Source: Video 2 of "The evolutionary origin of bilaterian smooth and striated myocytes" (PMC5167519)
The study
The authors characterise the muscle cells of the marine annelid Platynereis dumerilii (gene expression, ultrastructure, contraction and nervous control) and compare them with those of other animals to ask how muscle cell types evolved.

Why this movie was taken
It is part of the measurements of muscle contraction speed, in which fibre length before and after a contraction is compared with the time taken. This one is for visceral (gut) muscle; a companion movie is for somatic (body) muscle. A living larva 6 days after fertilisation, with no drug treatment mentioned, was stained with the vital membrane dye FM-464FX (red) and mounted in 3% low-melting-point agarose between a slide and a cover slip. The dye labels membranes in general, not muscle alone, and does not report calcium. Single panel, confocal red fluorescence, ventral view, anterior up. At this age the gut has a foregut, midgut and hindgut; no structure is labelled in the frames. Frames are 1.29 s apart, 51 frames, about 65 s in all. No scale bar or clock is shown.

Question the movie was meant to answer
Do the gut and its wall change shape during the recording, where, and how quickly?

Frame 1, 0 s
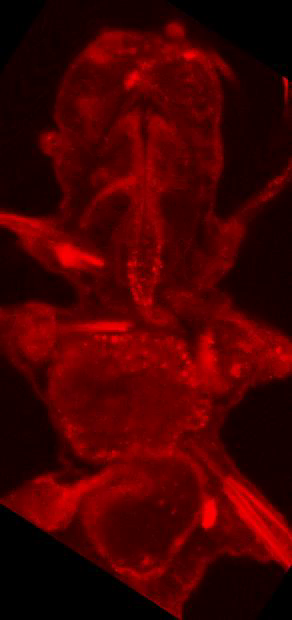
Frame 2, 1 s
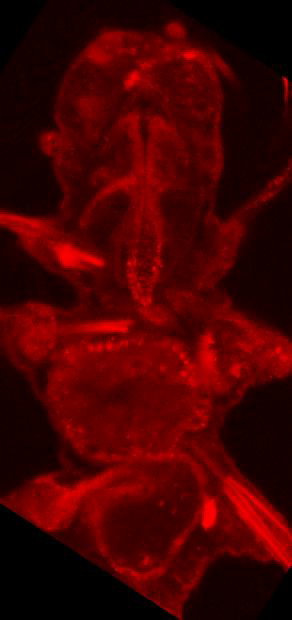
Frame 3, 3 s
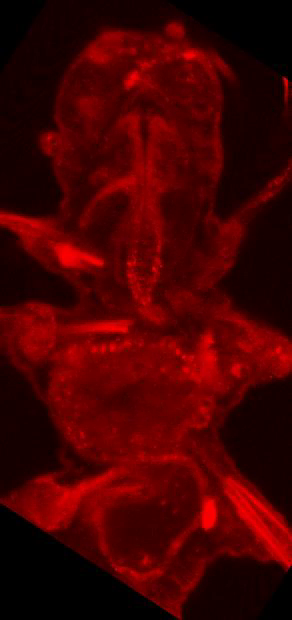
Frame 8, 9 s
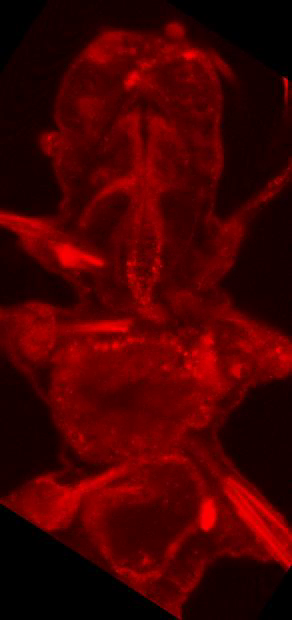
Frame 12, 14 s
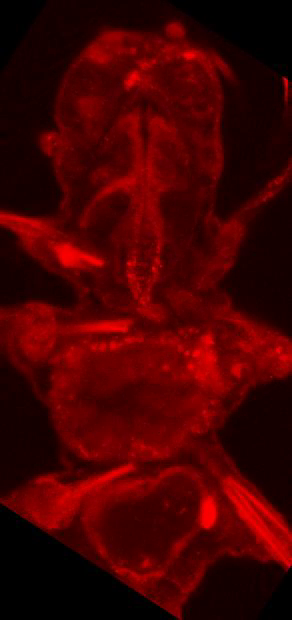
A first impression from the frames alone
The midgut may switch between two repeatable configurations; the jump at 0–1 s resembles the one at 45–46 s. Seen: at 0 s many puncta lie behind the midgut's front margin. At 1 s most are gone, leaving a clean beaded row and a flatter, slightly more posterior rear margin. Puncta return as a deep band at 18–19 s, thin slowly, and give way to a beaded row again at 45–46 s while the rear margin moves back and flattens. The notes treat these as separate local events. Inference: the midgut may toggle between two mechanical states, perhaps by lifting or rolling dorsoventrally when out-of-plane fibres shorten, so part of what was called focus change would itself be contraction. Two similar switches about 45 s apart could also hint at a slow cycle, but two events cannot establish a period. The switches differ in one respect: the neighbouring chaeta moves at 45–46 s and not at 0–1 s.

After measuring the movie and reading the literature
Larval midgut moves, but not between two states
In one six-day-old worm larva the midgut changes shape in several abrupt steps and slow recoveries, and although two of these changes end up partly alike, the gut passes through about six different shapes instead of flipping between two.

What could not be tested comes first: with one plane, one larva and 65 seconds, neither depth motion, recurrence nor muscle contraction as the cause can be established.

The midgut of this six-day Platynereis larva plainly changes shape. The head stays within 0.2 pixel, so drift does not explain it. Both named steps are real (2 of 2). Puncta behind the front margin fall after the first frame, return as a deep band at 18-21 s and thin slowly. The rear margin moves back at both times. The chaeta moves near 45 s and not at 0-1 s.

The two-state claim fails its direct test. Dividing the movie into two groups works no better than for continuous surrogate series (silhouette 0.32 against a mean of 0.32), while a synthetic two-state series gives 0.76; more groups, up to six or seven, fit better than any of 60 surrogates. The best two-group split leaves frames 1 and 2 together.

Whether the two steps are alike has a mixed answer. As single steps they are not: the front bead row moves about 8 pixels backward at 0-1 s and about 9 forward from 43 to 46 s while the gut expands, flow cosine 0.09. The late loss of puncta also comes mostly before the mechanical jump. Yet over the next few frames the beads move back, flow from frame 36 to 41 resembles the first step (0.63), and with 3- or 5-frame gaps this is the best endpoint match in the movie (97th percentile). That favours the reader. It is weak because other windows near frames 22-25 score similarly, backward motion of this type is common, and the front margin, where the puncta are, does not match (0.11 and 0.01).

I infer a resting shape disturbed by several local contractions, each followed by recoil. Frame 1 would be the tail of an earlier contraction: the first step reverses the forward pull at 17-18 s (-0.78). The shape near the end returns to the early one (0.75). Contraction carrying puncta through the section is possible and untested.

The paper uses this movie for fibre shortening (Fig 4G), shows smooth midgut muscle at this age, and states that peristalsis begins at six days. PMC4307165 records sphincter contractions at six days and intermittent gut activity at 6.5. Juvenile movies show repeating waves and no two-block pattern (0 of 2), but do not test this stage.

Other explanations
1. True two-state toggle (about 0.1). For: centre 0.60 and rear 0.67 for frame 1 v 24-34, against 0.33 and 0.57 for frame 1 v 4-10; rear 0.80 for 37-42 v 4-10 against 0.67 v 24-34; wide-window match at the 97th percentile (though windows overlap and four gaps were tried). Against: front 0.11 for frame 1 v 24-34 and 0.01 v 35-36; 37-42 equally far (0.22) from 4-10 and 24-34 at the front; k=2 no better than surrogates.
2. Dorsoventral lifting or rolling (about 0.25 as a contributor). For: puncta vanish instead of only translating. Against: residual after in-plane warping (0.54-0.57) is not diagnostic; not testable in one plane.
3. Stage, sample or focus drift (about 0.02). Against: checks.
4. Video compression or splicing (about 0.02). Against: difference images follow anatomical margins; head differences are weak and blocky.
5. Somatic twitch driving 36->37 (about 0.2). For: chaeta moves, head similarity dips to 0.95. Against: rod movement is gradual and goes with outward gut expansion, so the gut may be pushing it; direction of cause untested.
6. A slow ~45 s cycle: two events in 65 s cannot test it.

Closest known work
PMC4307165 (opened in passages) is nearest outside the source: GCaMP6 imaging at 6 dpf shows regular contractions of the foregut-midgut sphincter, and gut activity at 6.5 dpf is scored as percentage of time and raised by MIP. Same: species, age, intermittent gut contraction. Differs: no shape-state analysis in the passages read. PMC5167519 (source, opened in passages): same larva; reports myocyte shortening and larval peristalsis, not configurations. Left as new: only a description of several midgut shapes in 1 larva. PMC8874353 and PMC6568239 were seen in searches and not opened. Five searches found no two-state larval midgut.

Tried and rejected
My first reading, that the two steps move in opposite directions, was too strong: it holds for 1->2 against 34->37, but over 36->41 the motion turns backward and resembles 1->2. The first similarity script crashed after the drift test and was fixed. Box registration of the rod gave jumps not supported by the picture and was replaced by a centroid. The front-ridge trace left the margin and was discarded; the rear trace is unreliable at frames 12 and 20, and its left part steps between branches elsewhere. A shift-tolerant similarity was added. The Video 3 transmitted panel gave an invalid matrix because of its last frame and was not used. Residual after warping did not separate in-plane from out-of-plane motion.

